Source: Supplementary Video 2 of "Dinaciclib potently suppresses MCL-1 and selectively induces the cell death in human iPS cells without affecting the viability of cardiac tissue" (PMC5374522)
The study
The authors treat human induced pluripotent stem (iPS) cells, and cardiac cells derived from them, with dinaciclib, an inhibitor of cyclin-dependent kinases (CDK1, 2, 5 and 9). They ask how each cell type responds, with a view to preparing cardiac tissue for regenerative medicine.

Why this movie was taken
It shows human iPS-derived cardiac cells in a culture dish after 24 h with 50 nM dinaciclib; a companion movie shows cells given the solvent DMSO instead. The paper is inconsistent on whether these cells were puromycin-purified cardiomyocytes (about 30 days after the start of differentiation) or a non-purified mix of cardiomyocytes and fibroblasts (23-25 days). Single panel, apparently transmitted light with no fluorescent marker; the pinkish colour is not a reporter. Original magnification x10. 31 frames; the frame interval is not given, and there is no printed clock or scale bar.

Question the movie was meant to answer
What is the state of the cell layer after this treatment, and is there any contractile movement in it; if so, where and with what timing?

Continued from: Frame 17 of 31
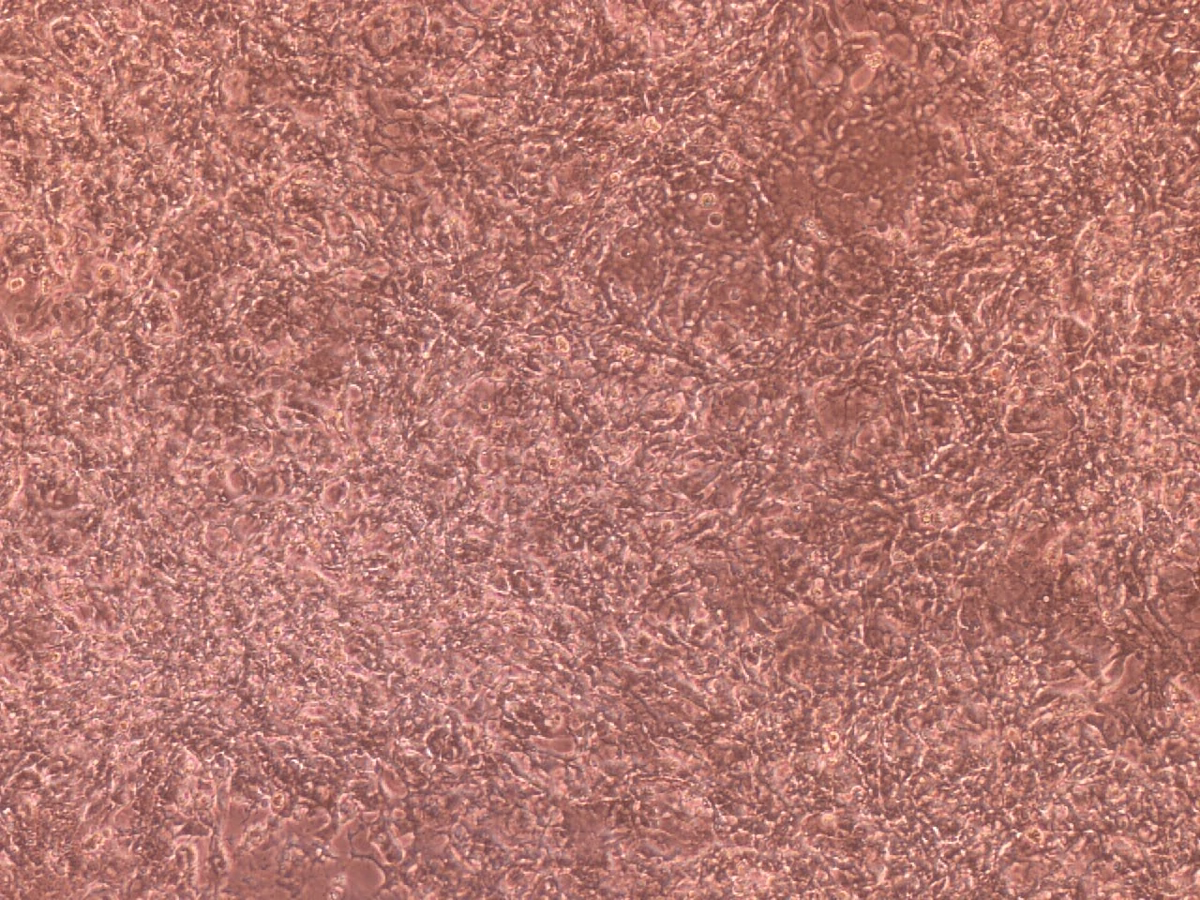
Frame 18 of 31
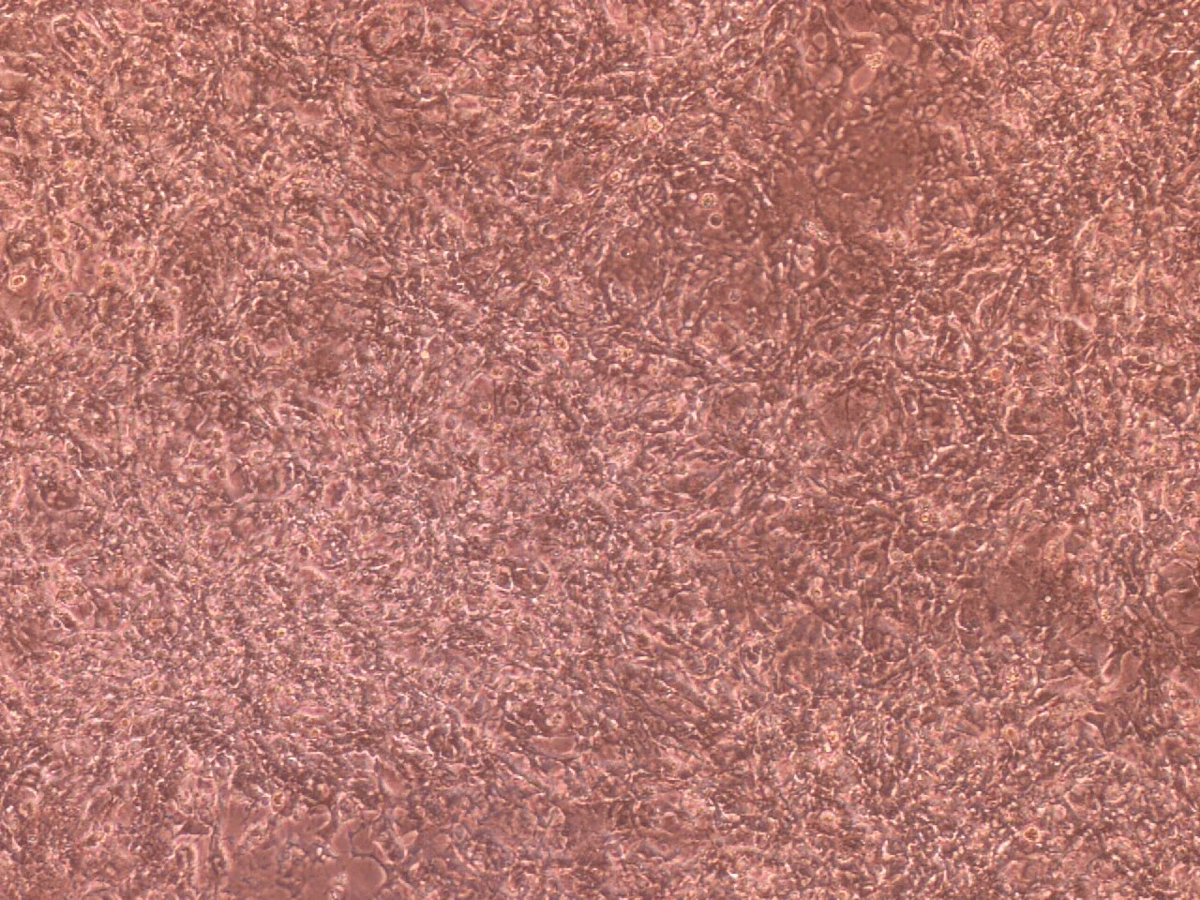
The cardiac sheet contracts again, with the largest displacement so far. Nearly three quarters of the layer has moved, by up to about 40% of the length of the small oval body, and the same groups pull in the same directions as at frame 6. The ring-shaped body and its packed neighbours are drawn obliquely inward, the elongated cells at the opposite margin are drawn back toward the sheet, and the paired rounded bodies stay nearly fixed.

Cells converge on several foci: among the packed cells beside the ring-shaped body, near the dark patch, in the packed central region, at the edge of the creased smooth patch and at the margin. Local area shrinks by roughly 4 to 5% there while cells between foci are stretched by a similar amount, so strongly contracting groups pull on weaker or passive neighbours.

This second beat comes 12 frames after the contraction seen at frame 6. The larger movement may mean a stronger beat, but more likely this frame fell nearer the peak of shortening.

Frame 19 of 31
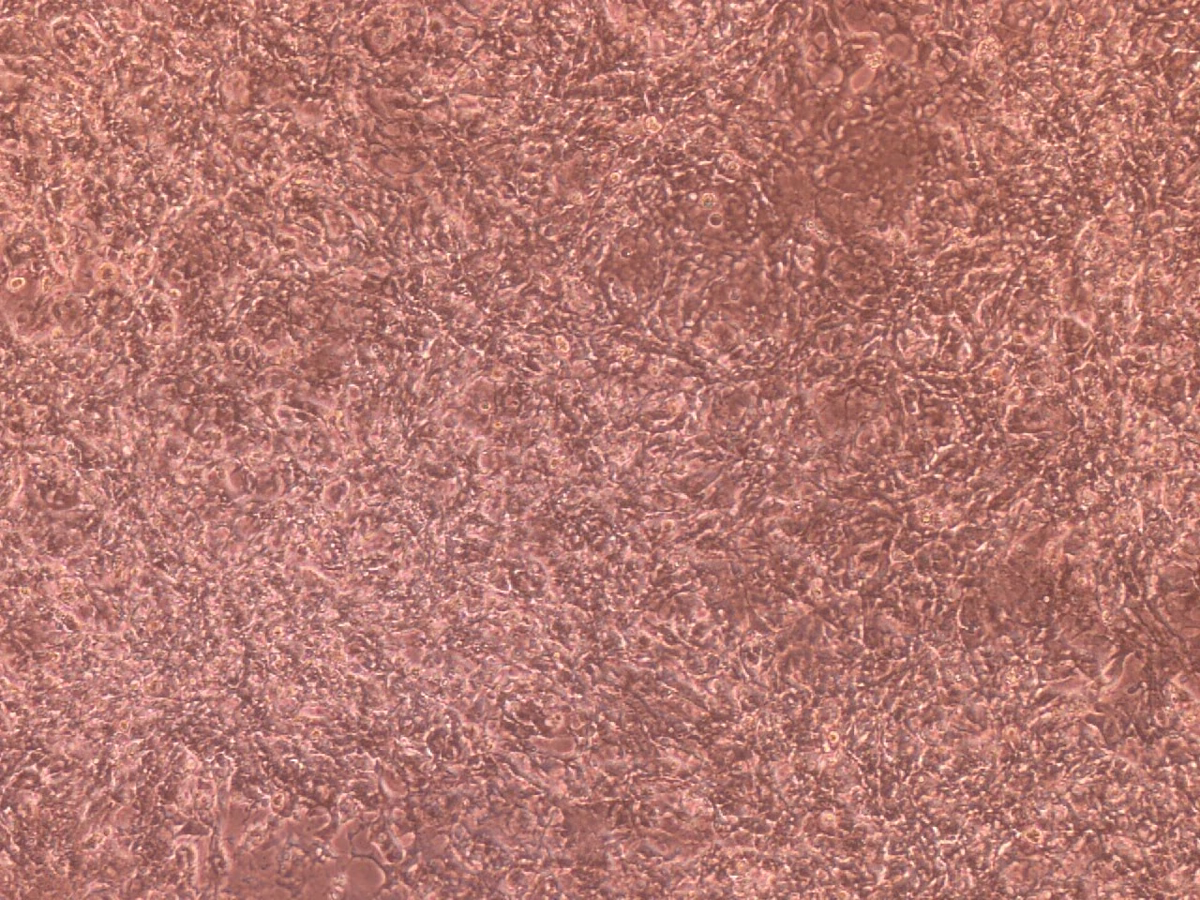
The cardiac sheet is relaxing from its second beat. About four fifths of the displacement has gone in one frame, and what remains has the same pattern: the ring-shaped body and its neighbours, the packed central cells and the elongated cells at the margin are all still slightly drawn in, along the directions they took at frame 18. The paired rounded bodies again stay put. Outlines lost at the height of the contraction are returning.

Most groups keep a similar fraction of their shortening, so regions relax nearly in step, as expected if they were excited almost together. A patch beside the creased smooth area seems to lag a little. SERCA and the sodium-calcium exchanger are probably clearing the last of the calcium, letting the remaining cross-bridges detach while stretched neighbours and matrix restore cell length.

Contraction and relaxation have now occurred twice in the same cells, so excitation-contraction coupling clearly persists in this culture after 24 h in dinaciclib.

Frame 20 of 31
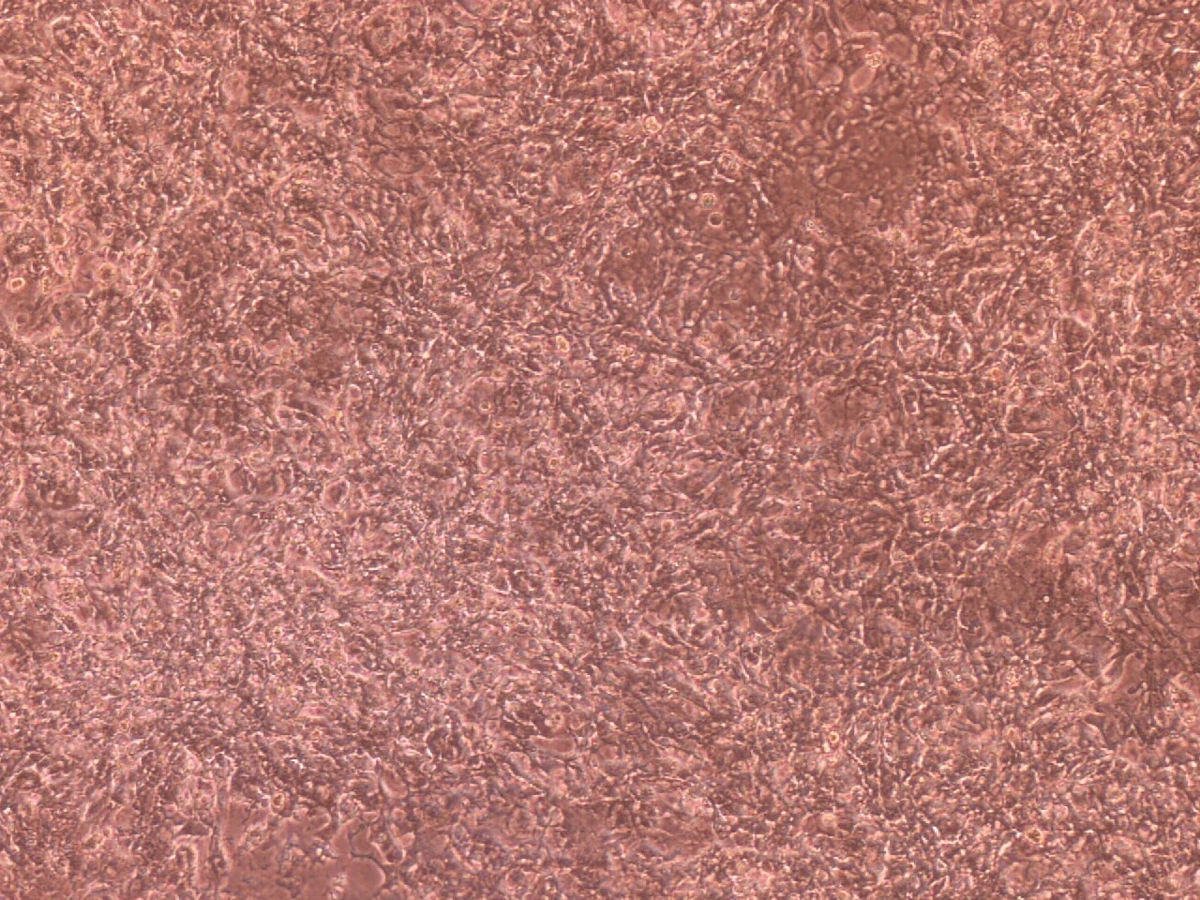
The cardiac sheet has all but finished relaxing. The slight displacement left in the previous frame has fallen to about a twentieth of the full contraction, and the ring-shaped body, the packed cells around it and the elongated cells at the margin are back almost at their resting positions. The paired rounded bodies never left theirs.

The layer therefore enters a second diastole. Force fell mostly in the first frame after the contraction and then tailed off, which resembles the slower final phase of relaxation as the last calcium is removed and stretched elements settle. The sampling is too coarse to measure that time course.

The cells return to the same places after each beat, so the pull is borne elastically without visible tearing or slipping of attachments. There is no new rounding.

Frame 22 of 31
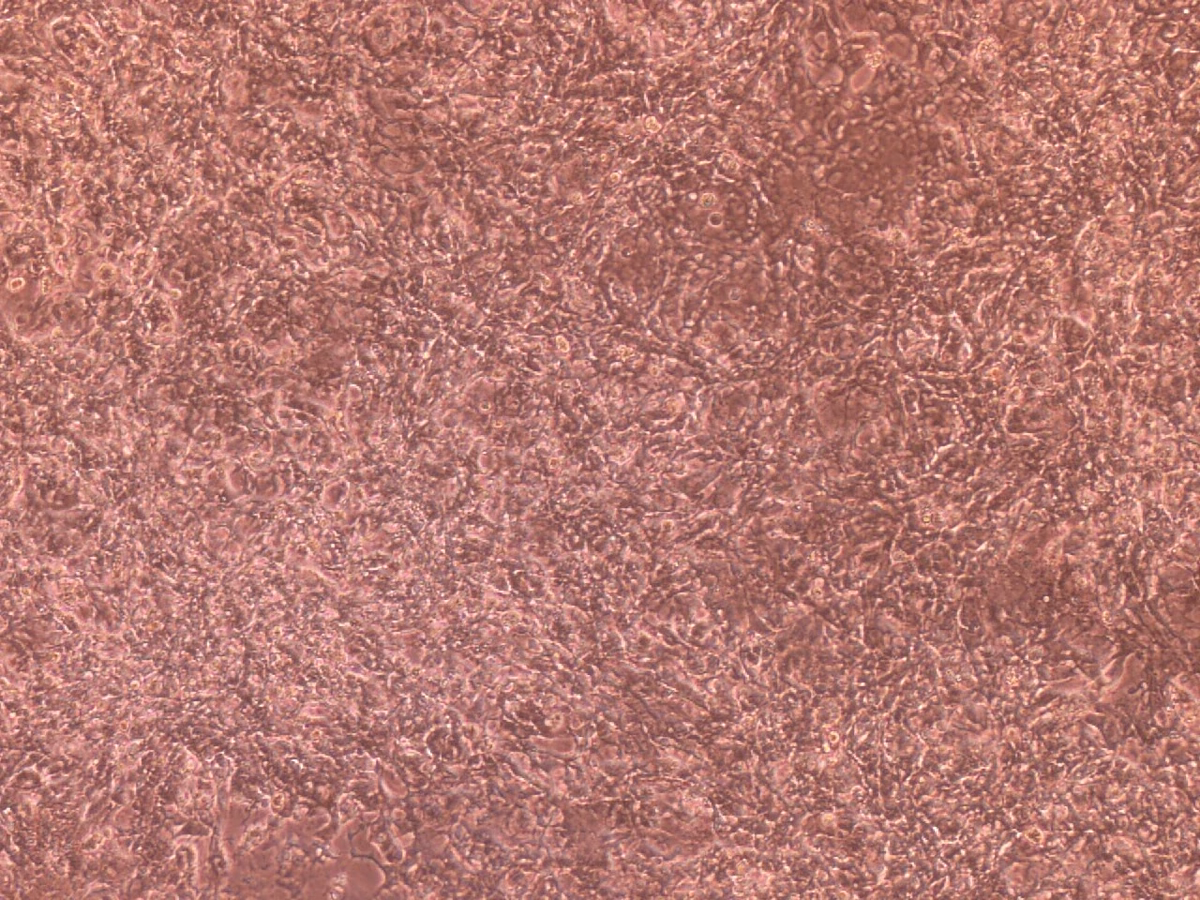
The cardiac sheet is at rest in its second diastole. Through frames 21 and 22 the smooth oval cell, the curved cell beside it and the small rounded bodies nearby hold their positions, and so do the ring-shaped body and the marginal cells that moved most in the beat at frame 18. Fine border contrast varies a little, but no group of cells is displaced, so there is no sign of an extra twitch soon after the beat.

The absence of an early after-contraction fits calcium being cleared properly, because spontaneous calcium release after a beat can otherwise set off a second, smaller twitch. A calcium signal would be needed to confirm it.

The layer remains attached, without new rounding, and its resting shape matches that of the first diastole.

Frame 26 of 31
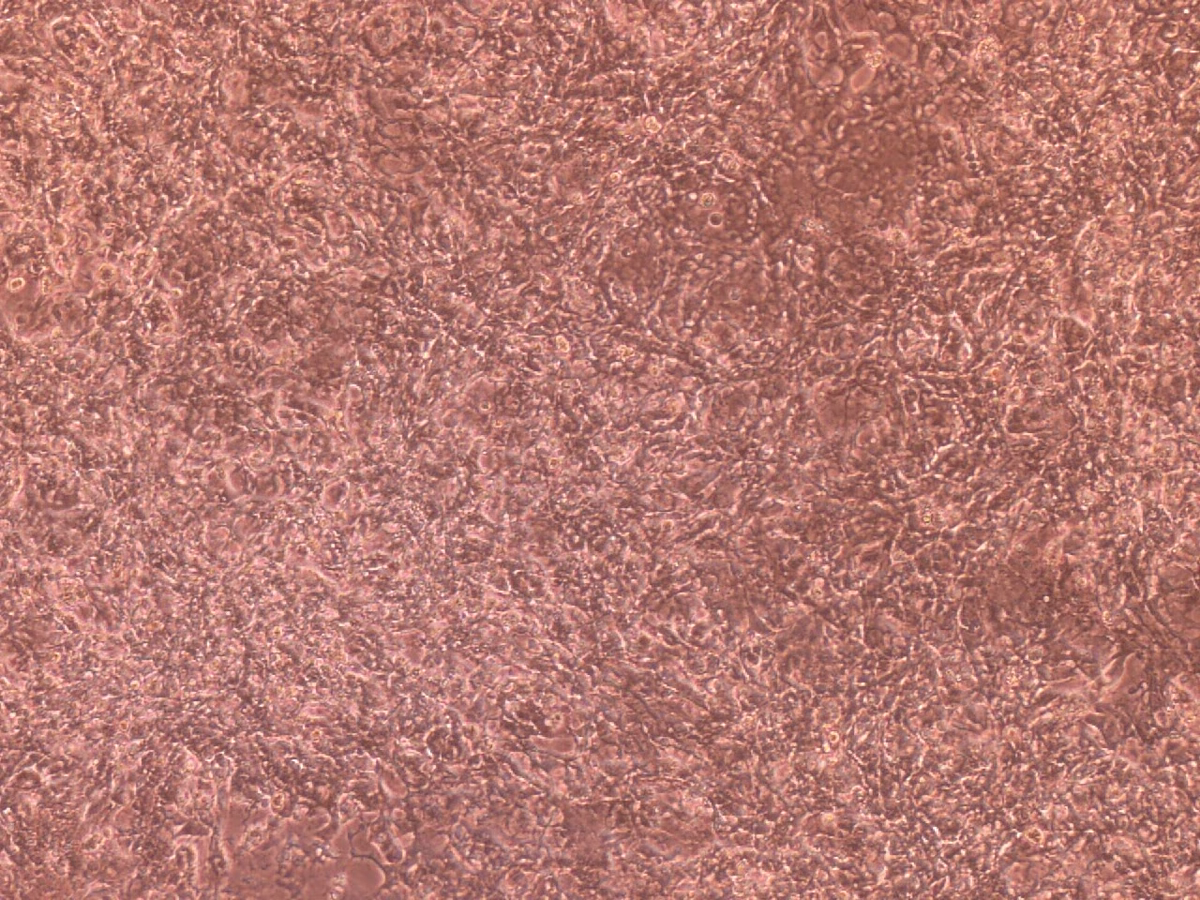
The cardiac sheet stays in diastole, with no contraction across these four further frames. The bright oval body, the ridge of aligned cells, the small bright bodies and the large smooth oval cell keep their places, and no region twitches alone. Borders sharpen slightly without moving.

The pause resembles the one between the first two beats: eight frames after the contraction at frame 18, the whole visible layer is still quiet. If the same pacemaker is firing regularly, its cells are probably depolarising slowly toward threshold while the rest of the layer waits near resting potential, and the next beat would be expected after a similar interval.

The layer can carry resting tension without visible motion, because steady force balanced by attachments leaves it still. The cells remain attached with no new rounding, so two beats have caused no visible damage.

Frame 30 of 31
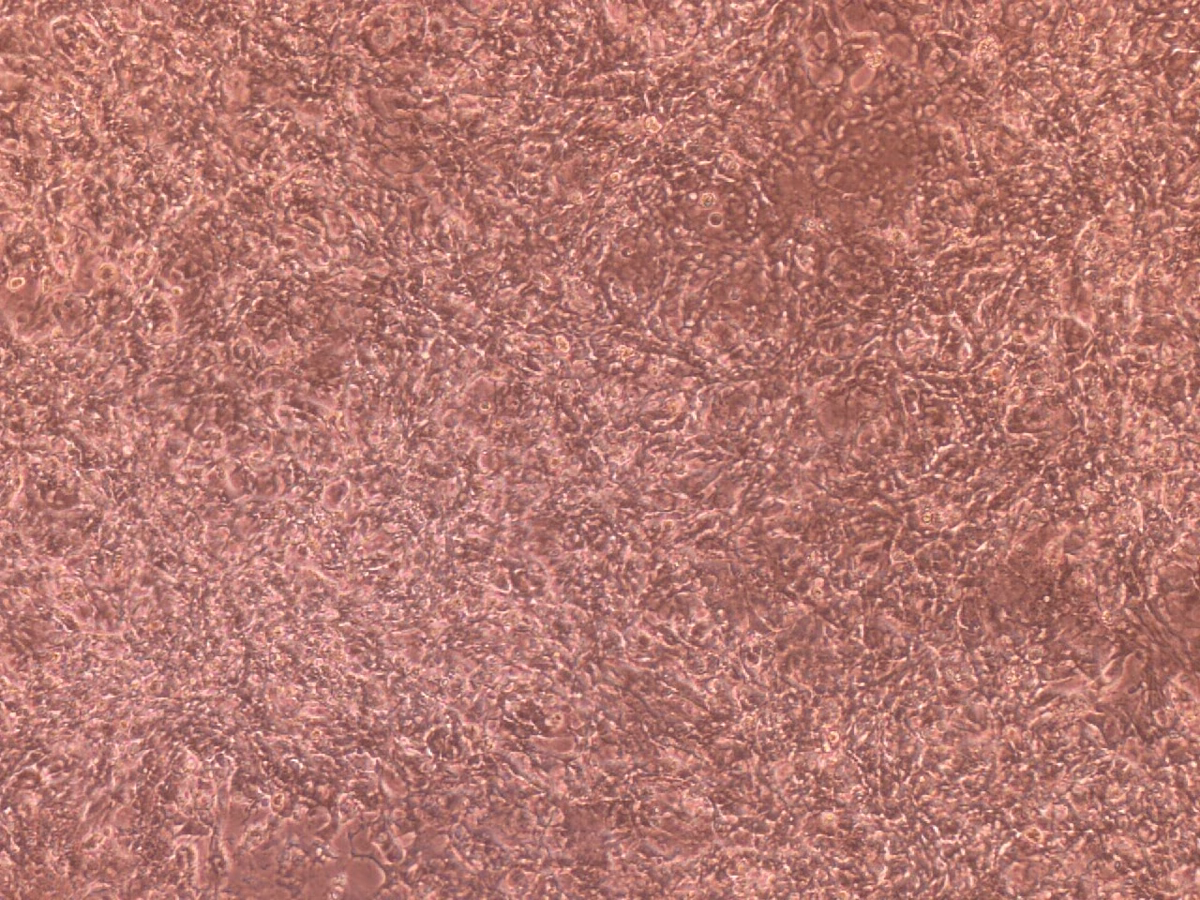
The cardiac sheet rests through frames 27–29, then starts a third contraction at frame 30. Packed cells around the ring-shaped body and in the central region shift coherently along the same directions as in the earlier beats, by about a fifth to a quarter of the displacement at frame 18. The elongated cells at the opposite margin have covered a smaller part of theirs, and the paired rounded bodies stay put. The frame is also slightly softened, as if motion began during its exposure.

The pattern closely matches the onset at frame 5, including the smaller share of movement at the margin. The margin may therefore be activated slightly later, although slower force build-up or mechanical loading there would look the same.

Frame 5 to frame 30 spans 25 frames and two cycles, or about 12.5 frames per beat. A regular slow pacemaker, probably one dominant source, explains this. Compression refresh would not move cells in the same directions each time. The cells remain attached.

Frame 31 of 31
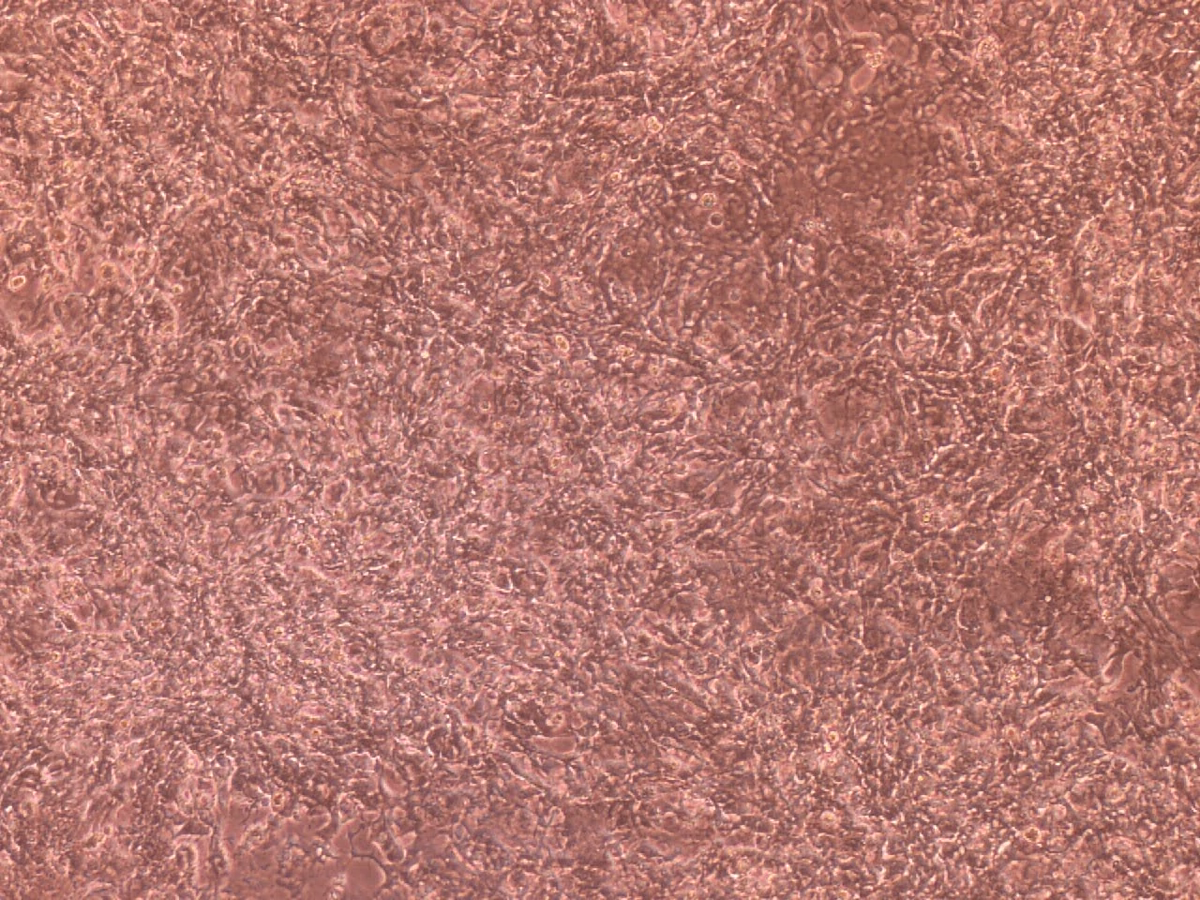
The cardiac sheet ends the movie in its third contraction. More than half of the layer is displaced, and almost exactly as at frame 6: the ring-shaped body and its packed neighbours are drawn obliquely inward, the elongated cells at the opposite margin are pulled the other way by up to about a third of the length of the small oval body, and the paired rounded bodies hardly move. The recording stops before relaxation can be seen.

This completes a regular series. Contractions appear at frames 6, 18 and 31, with onsets caught at frames 5 and 30, so the layer beats about every 12.5 frames. The same cells pulling in the same directions each time suggests a stable source of excitation, consistent coupling and a fixed mechanical layout of contracting and passive cells.

After 24 h in dinaciclib this layer is attached, shows no new rounding and still beats rhythmically. Rate in seconds needs the frame interval, and an effect of the drug on rate or force needs replicate control fields.

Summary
Cardiac cells beat when pacemaker-like cells depolarise, current spreads through gap junctions, and calcium release lets cross-bridges shorten sarcomeres and tug neighbours. The sheet here does this after 24 h in dinaciclib. It contracts three times, at frames 5–6, 18–19 and 30–31, and rests almost motionless between beats. The first two contractions are followed by full recoil; the movie ends during the third. At frame 18 nearly three quarters of the layer is displaced, by at most about 0.6% of the field's width. The sheet stays dense and attached, with scattered rounded bodies but no new rounding or detachment. Without a pre-treatment view, earlier cell loss cannot be excluded.

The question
The movie answers it largely. The layer is almost continuous and attached, and it contracts rhythmically. Movement is layer-wide but uneven: it is strong among the packed cells around the ring-shaped body, in the packed central region, and among the pale elongated cells at the opposite margin, while the paired rounded bodies hardly move. Opposed directions across the field exclude a moving dish, and recoil with a repeated pattern excludes focus or compression as the cause.

Beats recur about every 12.5 frames, with visible motion lasting about two frames. The frame interval is unknown, so no rate follows. If a twitch lasts about 0.4–1 s, as in single iPS-derived cardiomyocytes (PMC3984432), the period would be roughly 2–6 s; this is a guess.

The DMSO movie shows a similar layer-wide beat, at frames 8 and 24–25, with larger displacement and a longer interval in frames. One field of each, with unknown frame intervals, cannot show whether dinaciclib changed force or rate. It does show that dinaciclib did not abolish beating. It does not show that every cell survived or that all the cells are cardiomyocytes.

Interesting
First, contraction converges on several foci, where local area shrinks by roughly 4–5%, while cells between them stretch by a similar amount. Stronger cardiomyocytes pulling on weaker cells or fibroblasts would explain this. The pattern is clear, but the cell types are a guess; displacement mapping followed by troponin T and vimentin staining of the same field would test it.

Second, at both recorded onsets (frames 5 and 30) the elongated cells at one margin have covered a smaller share of their movement than the packed cells elsewhere. Slow conduction to the margin could cause this, as could local stiffness or slower force build-up. Confidence is low; fast voltage or calcium imaging would separate them.

Third, beating persists under a drug that blocks CDK9 and so should reduce new transcription. Existing channels, calcium-handling proteins and sarcomeres may last beyond 24 h, or transcription may be only partly blocked at 50 nM. The movie cannot tell these apart; measuring RNA polymerase II phosphorylation, and following the same field for days with DMSO controls, would.

